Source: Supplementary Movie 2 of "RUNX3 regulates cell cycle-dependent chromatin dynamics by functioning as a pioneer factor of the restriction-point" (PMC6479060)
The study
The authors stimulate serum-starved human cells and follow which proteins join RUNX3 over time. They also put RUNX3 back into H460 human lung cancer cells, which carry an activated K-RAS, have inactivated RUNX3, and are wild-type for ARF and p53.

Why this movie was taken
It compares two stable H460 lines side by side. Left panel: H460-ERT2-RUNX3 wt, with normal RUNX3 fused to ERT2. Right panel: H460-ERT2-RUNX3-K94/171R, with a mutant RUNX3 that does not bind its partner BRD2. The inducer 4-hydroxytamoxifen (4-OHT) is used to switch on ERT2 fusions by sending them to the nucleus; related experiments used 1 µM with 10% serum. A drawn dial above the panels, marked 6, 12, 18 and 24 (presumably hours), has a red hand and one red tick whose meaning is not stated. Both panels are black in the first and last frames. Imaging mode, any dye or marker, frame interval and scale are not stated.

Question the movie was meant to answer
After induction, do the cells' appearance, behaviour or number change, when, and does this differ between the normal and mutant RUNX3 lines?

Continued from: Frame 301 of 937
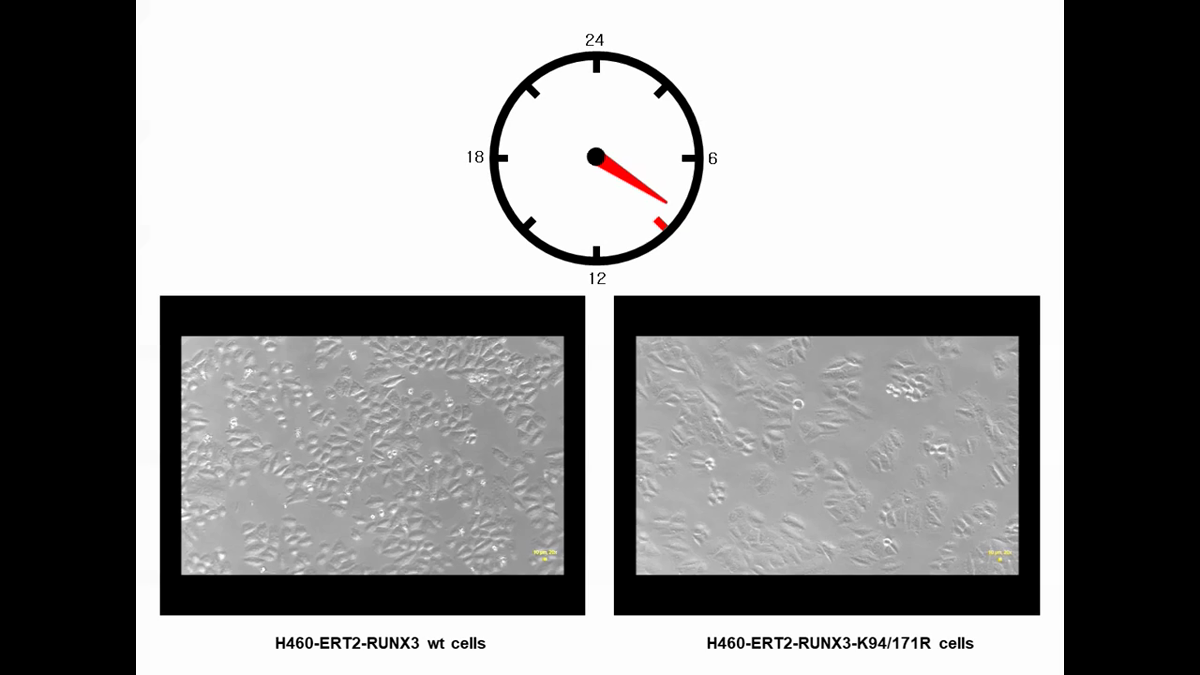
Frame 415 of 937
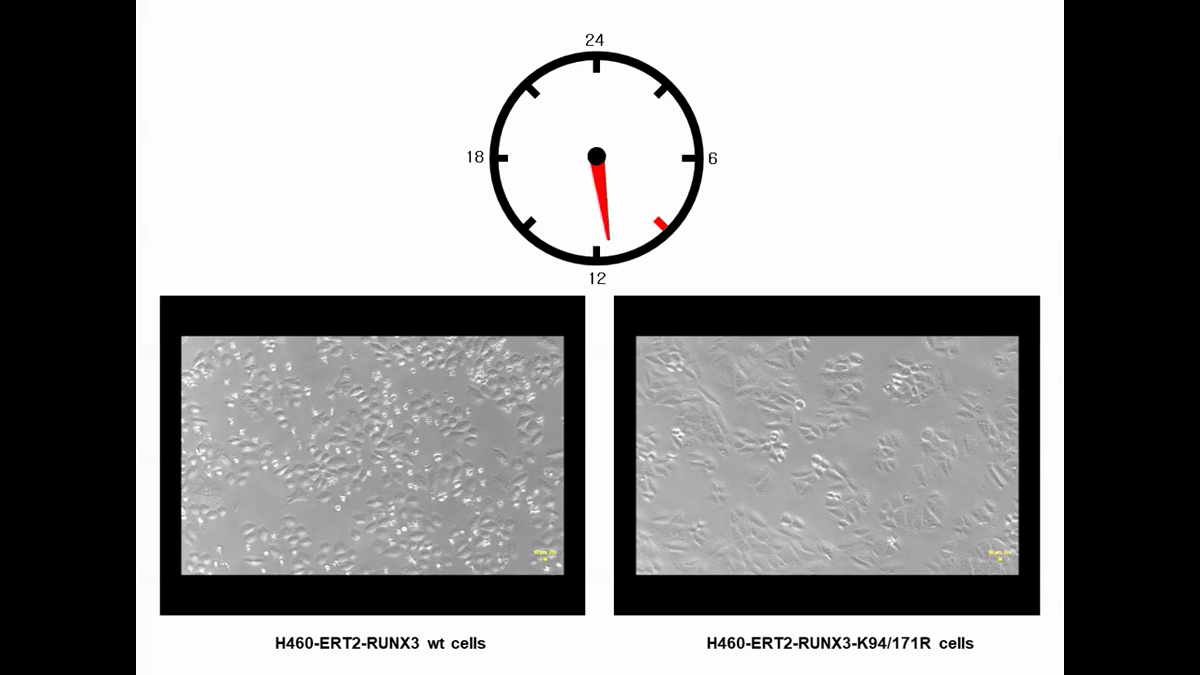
The wild-type RUNX3 culture is now losing cells on a wide scale, the first clear split between the lines. Between about 8.2 and 11.5 hours on the dial, small, bright, compact bodies multiply steadily across its islands, and the cells between them are less spread, with wider gaps. The rise is plain by about 10 hours, soon after the hand passes the marked tick, so the tick may flag when this response begins. Mitosis alone is unlikely, because bright bodies accumulate faster than cells respread; apoptosis is more probable, though no marker confirms it. The delay would suit RUNX3-BRD2 switching on genes such as ARF, which stabilises p53.

The K94/171R cells keep cycling: neighbours in one upper island round up together near 9 hours and largely flatten within two hours, and the earlier dividing island widens into a cobblestone of larger cells. This suggests the death needs BRD2 binding, although the wild-type culture's greater density could contribute.

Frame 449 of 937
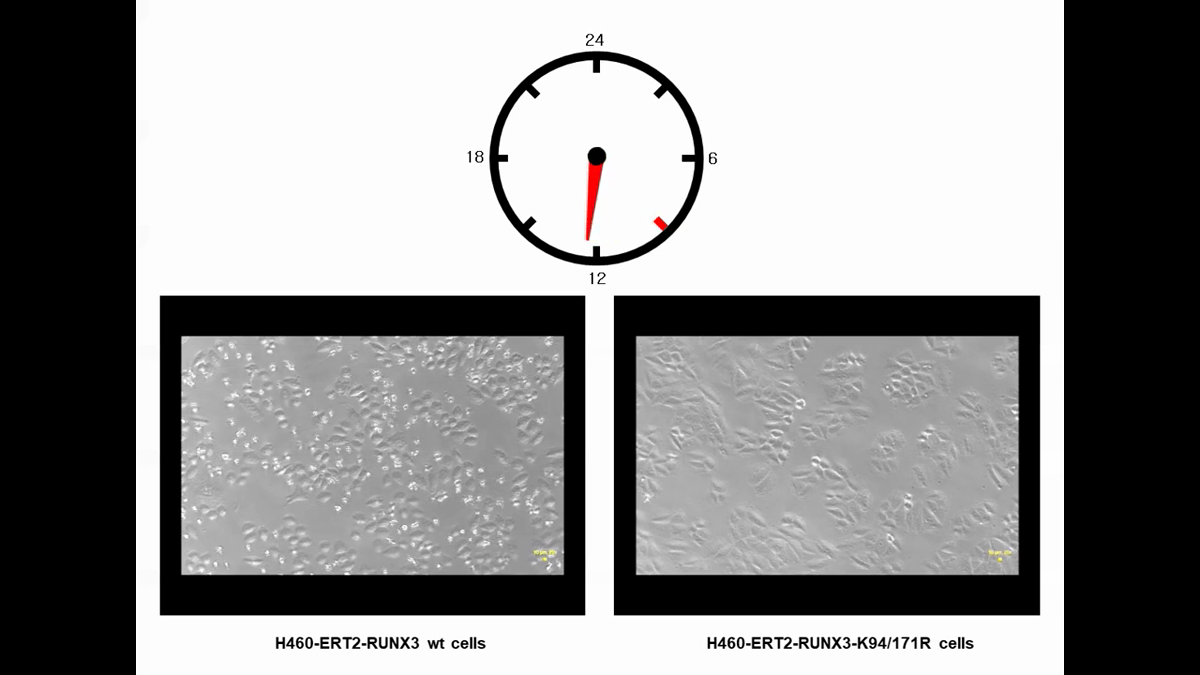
The wild-type RUNX3 cells keep dying, at a steady pace rather than in a sudden burst. From about 11.5 to 12.5 hours on the dial, more small, compact bodies appear in the middle and lower islands, while many of those already present stay shrunken or turn rough instead of respreading. This persistence strengthens apoptosis over mitosis. Many neighbours are still attached, so cells are committing at different times, perhaps because they met the RUNX3 signal at different cell-cycle stages or reached a p53-driven death threshold at different times.

The K94/171R cells still recover from rounding: the bright cells in the large upper island and in the central cluster settle into broader, closely packed cells, while a few others round up in islands on the far side. The long-lived sphere at the edge of a central island, round for about nine hours, begins to lose its smooth outline. Such a long delay could be a mitosis held by the spindle checkpoint, and the change could be the start of division, slippage out of mitosis or blebbing. The lines continue to diverge as expected if death requires BRD2 binding.

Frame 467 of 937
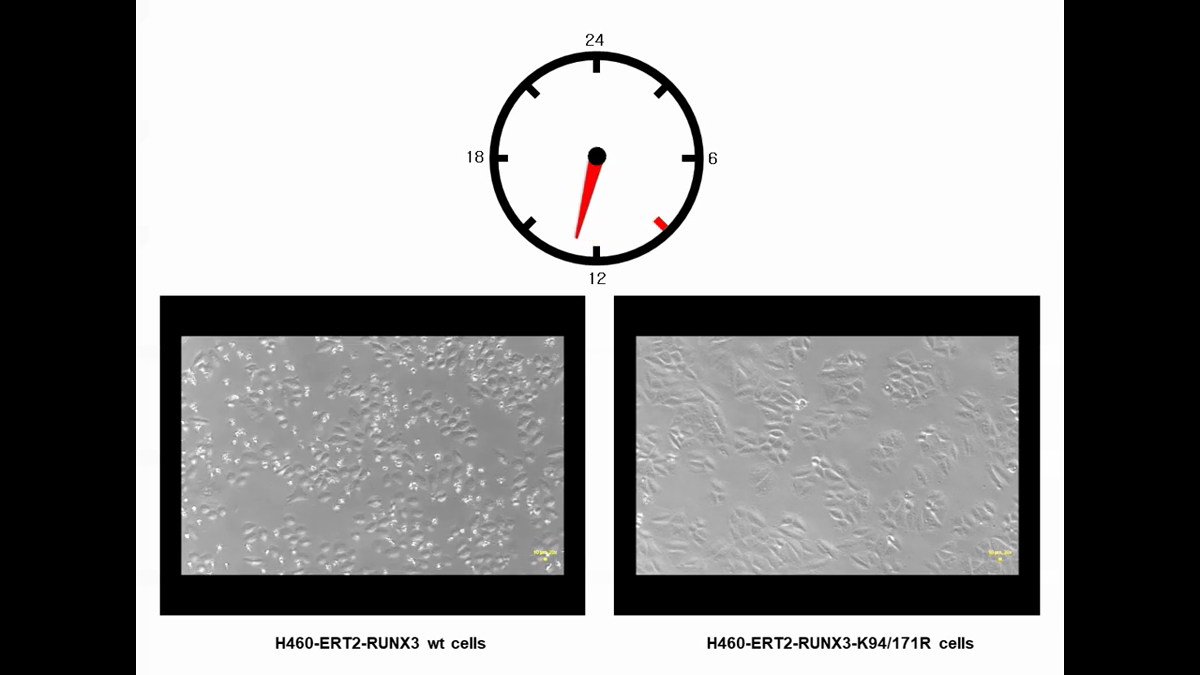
The wild-type RUNX3 culture remains in the same scattered, ongoing loss: over about half an hour, to roughly 13 hours on the dial, most of its compact bright bodies stay shrunken and in place instead of flattening. Cells in an ordinary mitosis would be expected to finish and respread within an hour or so, so this persistence continues to favour apoptosis, with caspases keeping the dying cells from rebuilding adhesions. The number of bright bodies does not clearly jump, and many attached cells survive between them, so the culture has not reached a sudden collapse.

Among the K94/171R cells, the long-lived sphere at the edge of the central island finally changes: after about nine hours as a smooth ball, its rim becomes irregular and it turns into a bright, lobed body. This could be a long-delayed division, or blebbing death after a failed one, and only later respreading would tell. Other rounded cells low in the culture dim and flatten, while the islands stay broad and attached.

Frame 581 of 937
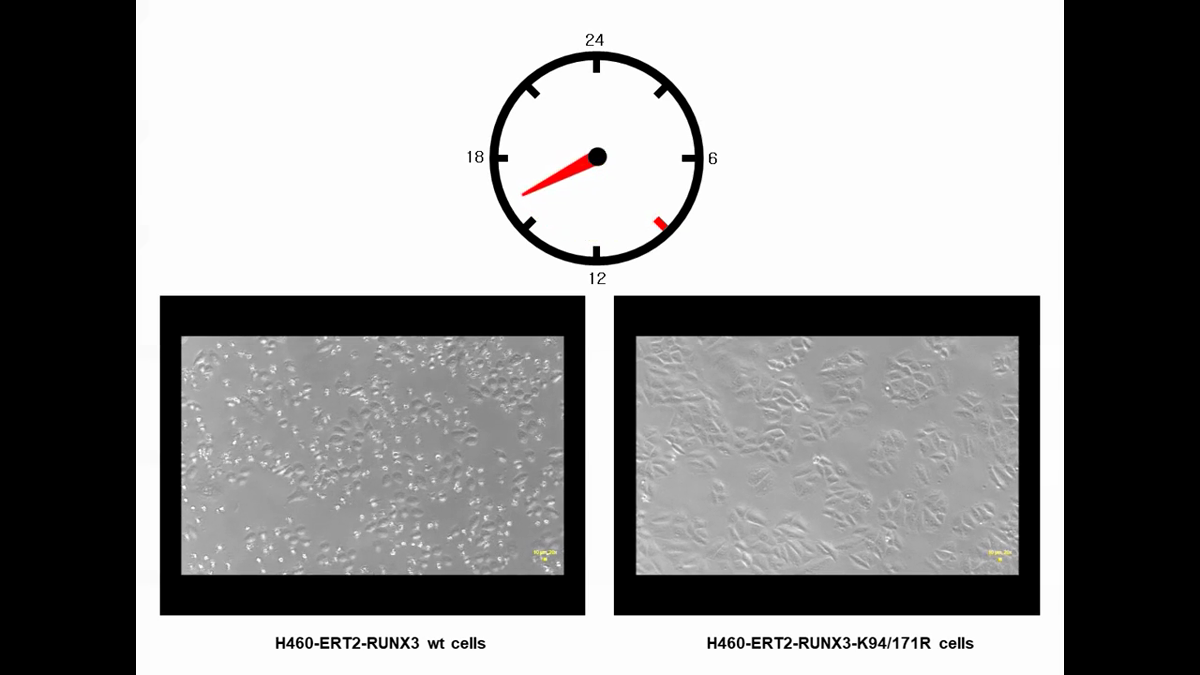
The wild-type RUNX3 culture is now thinning as well as accumulating dying cells. Between about 13 and 16.3 hours on the dial, its middle islands break into single cells and small groups with wider bare gaps, while many bright, compact bodies shrink in place. Apoptotic cells would do this as caspases dismantle their adhesions and cytoskeleton and they condense into remnants. The change is gradual, and the upper far island still holds many attached cells, so commitment to death remains staggered. Where neighbours die, survivors do not visibly refill the gaps, which would fit a RUNX3-driven G1 block alongside death, though shape alone cannot show arrest.

The K94/171R cells mostly recover. The former sphere separates into a few bright bodies by about 13.5 hours and these flatten onto the island edge within about two hours, so a mitosis delayed for some nine hours ended in respreading rather than death. Another group rounds up on the near side around 14 hours and flattens within about an hour or two. Recovery is not universal: at the lower edge, a cell that had been round since the start of the movie dwindles to a small grainy remnant, a probable death. Its isolation contrasts with the wild-type loss, and the mutant islands stay broad, which supports a need for BRD2 binding.

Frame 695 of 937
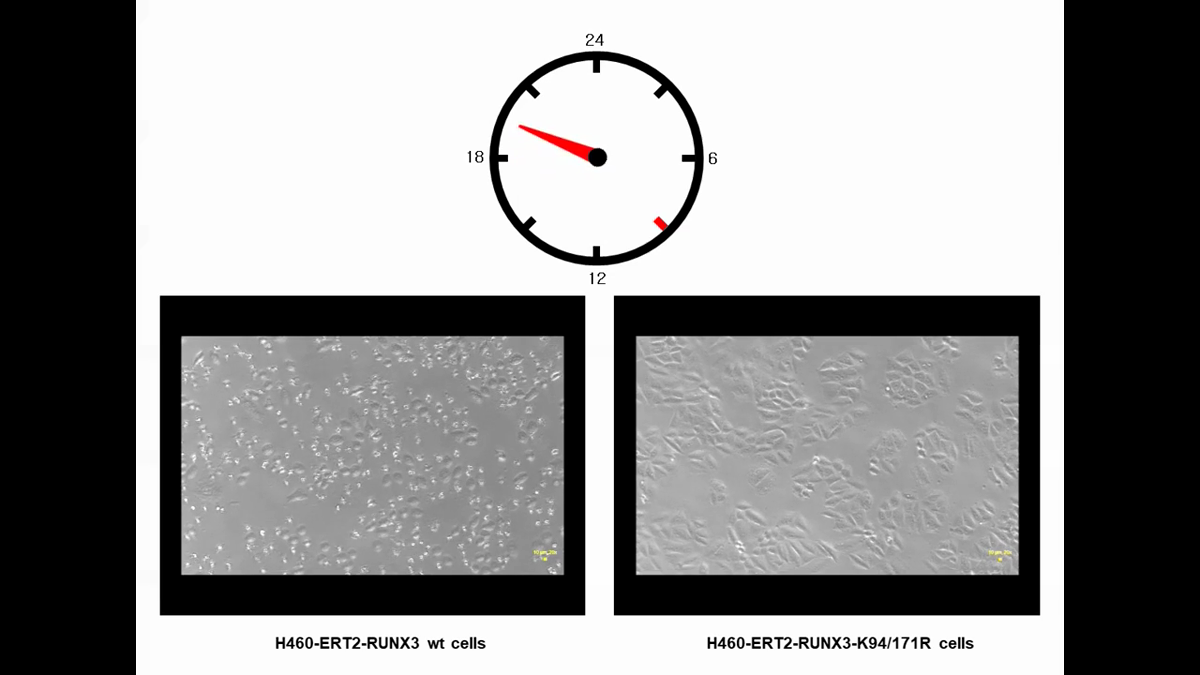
The wild-type RUNX3 culture is moving into a late, slower phase of loss. Between about 16.2 and 19.4 hours on the dial, the compact bodies mostly stay where they are and a few more cells shrink, while the middle islands remain split into scattered cells and remnants. Little respreads, as expected once caspases have cut adhesion and cytoskeletal proteins. Many remaining cells are dim and rounded in outline and barely change position, so some that I called survivors may be injured or dying; an arrested but living cell could look similar. The upper far island still keeps a patch of attached cells, so commitment to death is incomplete.

The K94/171R cells continue to round up and recover: a group near the lower edge brightens around 17 hours and largely flattens by 19.4, while cells in the central cluster round up later. Their islands stay broad and cohesive, which fits continued division under K-RAS drive and a death response that needs BRD2 binding.

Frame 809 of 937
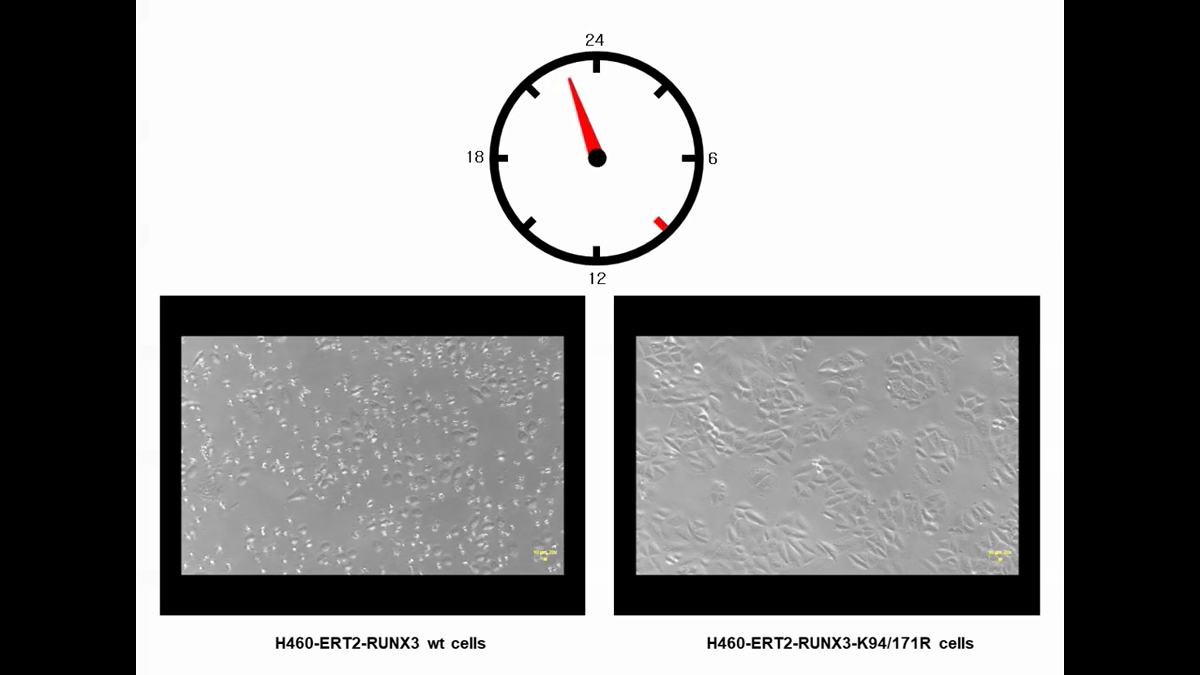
The K94/171R cells are still completing division late in the day, and these divisions bear on the restriction point as the early ones could not. S, G2 and M together usually take about 8 to 12 hours, so cells dividing at 20 to 22 hours on the dial probably crossed G1 after induction, with mutant RUNX3 present. Cells round up at the edge of the large cobblestone island and in a small far-side island near 20 hours and flatten within about an hour or so, and a lower group does the same near 20.5 hours. Other cells round up in the upper near-side islands by 22.7 hours. In the central cluster, a small bright body that appeared near 20.7 hours beside an already bright cell tip has not respread in about two hours, so it may be delayed or dying.

The wild-type culture barely changes: its compact remnants stay put, some slightly smaller or dimmer, with no clear respreading. Most death probably occurred earlier, though dim attached cells could be arrested, dying or already dead.

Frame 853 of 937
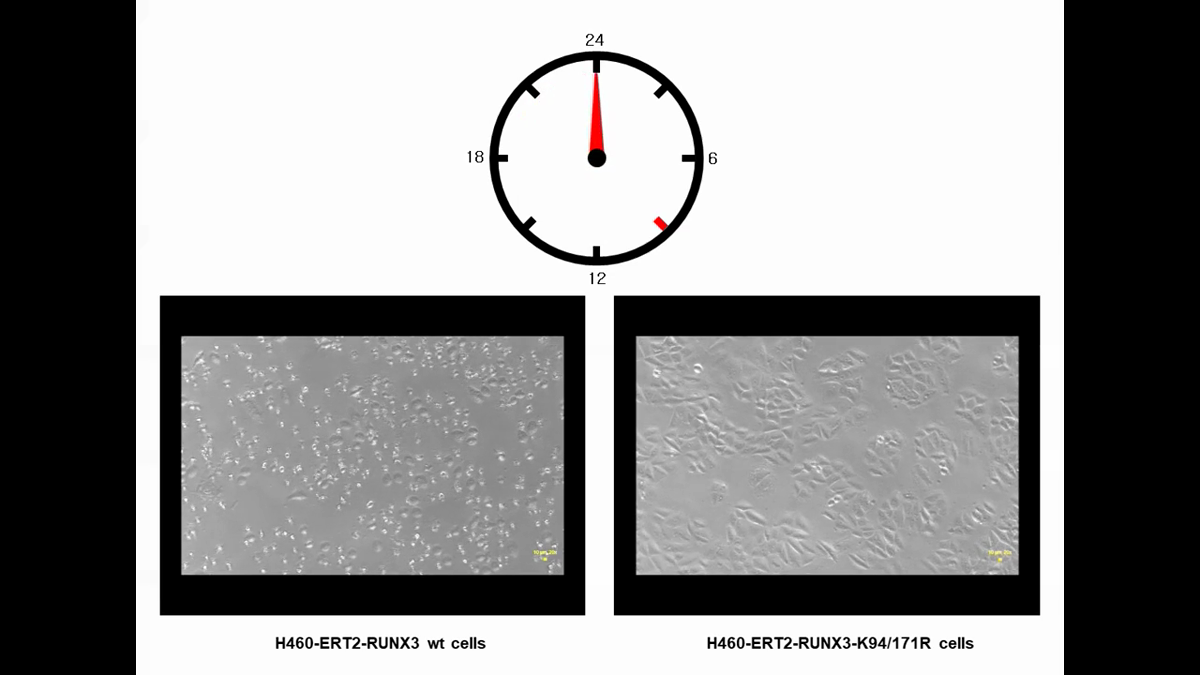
The K94/171R cells are still cycling as the dial reaches 24 hours. In the central cluster a spread cell beside the lingering bright body draws in, divides into a bright pair within about 20 minutes and is already flattening. The lingering body itself stays small and bright, so it is more likely damaged or dying than slowly dividing. Rounded cells in the upper near-side island dim and spread, while a few cells brighten and round up in the two neighbouring far-side islands, probably entering mitosis. Two smooth spheres near the upper edge stay round throughout, so their fate is open.

The wild-type RUNX3 culture hardly changes: its compact remnants stay in place without respreading, and its dim cells barely move, as expected after most death has run its course. A day of opposite outcomes supports a need for BRD2 binding. However, the lysine changes could disturb other RUNX3 partners, starting densities differed, and without a marker neither apoptosis nor G1 arrest is proven.

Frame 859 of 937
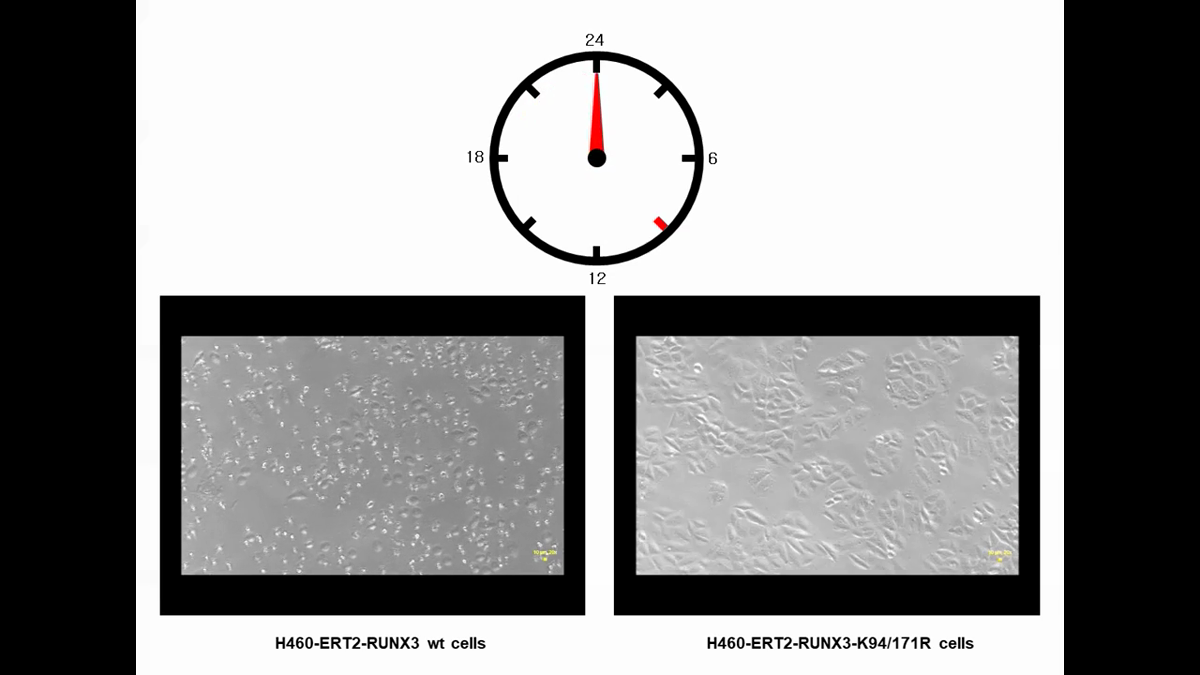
The K94/171R cells are still moving through division after the dial has stopped at 24 hours. At the earlier pace these frames would span only about 10 minutes. Near the lower edge of the culture, a small bright pair of round bodies appears side by side among spread cells and stays together, which fits a mother cell that has just divided, though too little time passes to see the daughters respread. The rounded cells in the two neighbouring far-side islands become less prominent, probably as they begin to flatten, but this panel also grows lighter overall, so part of that fading may be an exposure effect. The two smooth spheres near the upper edge remain round, and their fate is still open.

The wild-type RUNX3 cells show no clear change: their compact remnants stay in place and none respreads. That agrees with cells already dead or unable to rebuild adhesions, and the contrast between the lines holds.

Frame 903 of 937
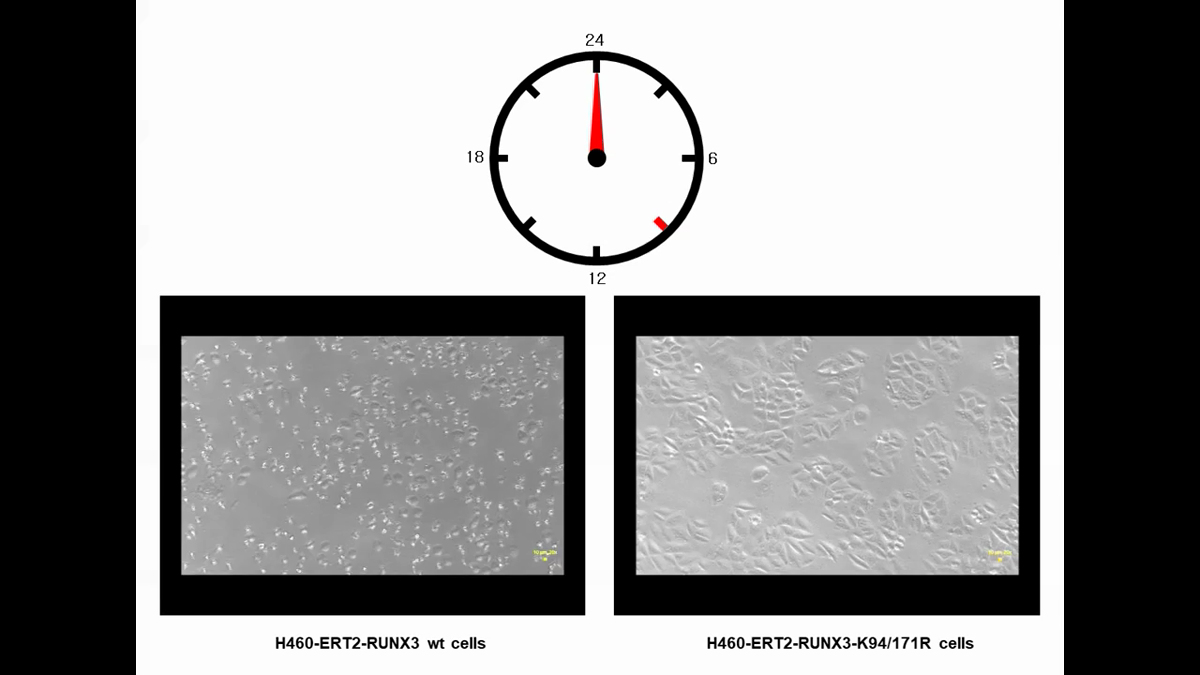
The K94/171R cells are still entering and leaving mitosis after the dial has stopped; at the earlier pace this interval is a little over an hour. The clearest case is a lone, flat cell in the open space near the central island, which pulls in its thin margins and becomes a smooth oval late in the interval. A cell at the tip of a neighbouring strand rounds similarly. This fits mitotic entry, when CDK1 activity loosens focal adhesions and RhoA-driven actomyosin stiffens the cortex. Another cell, lower down, contracts sharply within minutes and becomes spiky and lobed, so it may be dividing or blebbing toward death. Several neighbours in a near-side strand also become bright and rounded.

Meanwhile, the newly divided cells in the central island, and those in the outer of the two far-side islands, flatten among their neighbours. That supports real respreading rather than the exposure change I suspected. The small lingering bright body in the central island and the two upper spheres do not recover.

The wild-type cells show no clear rounding or recovery, consistent with death or lasting loss of adhesion rather than a brief pause.

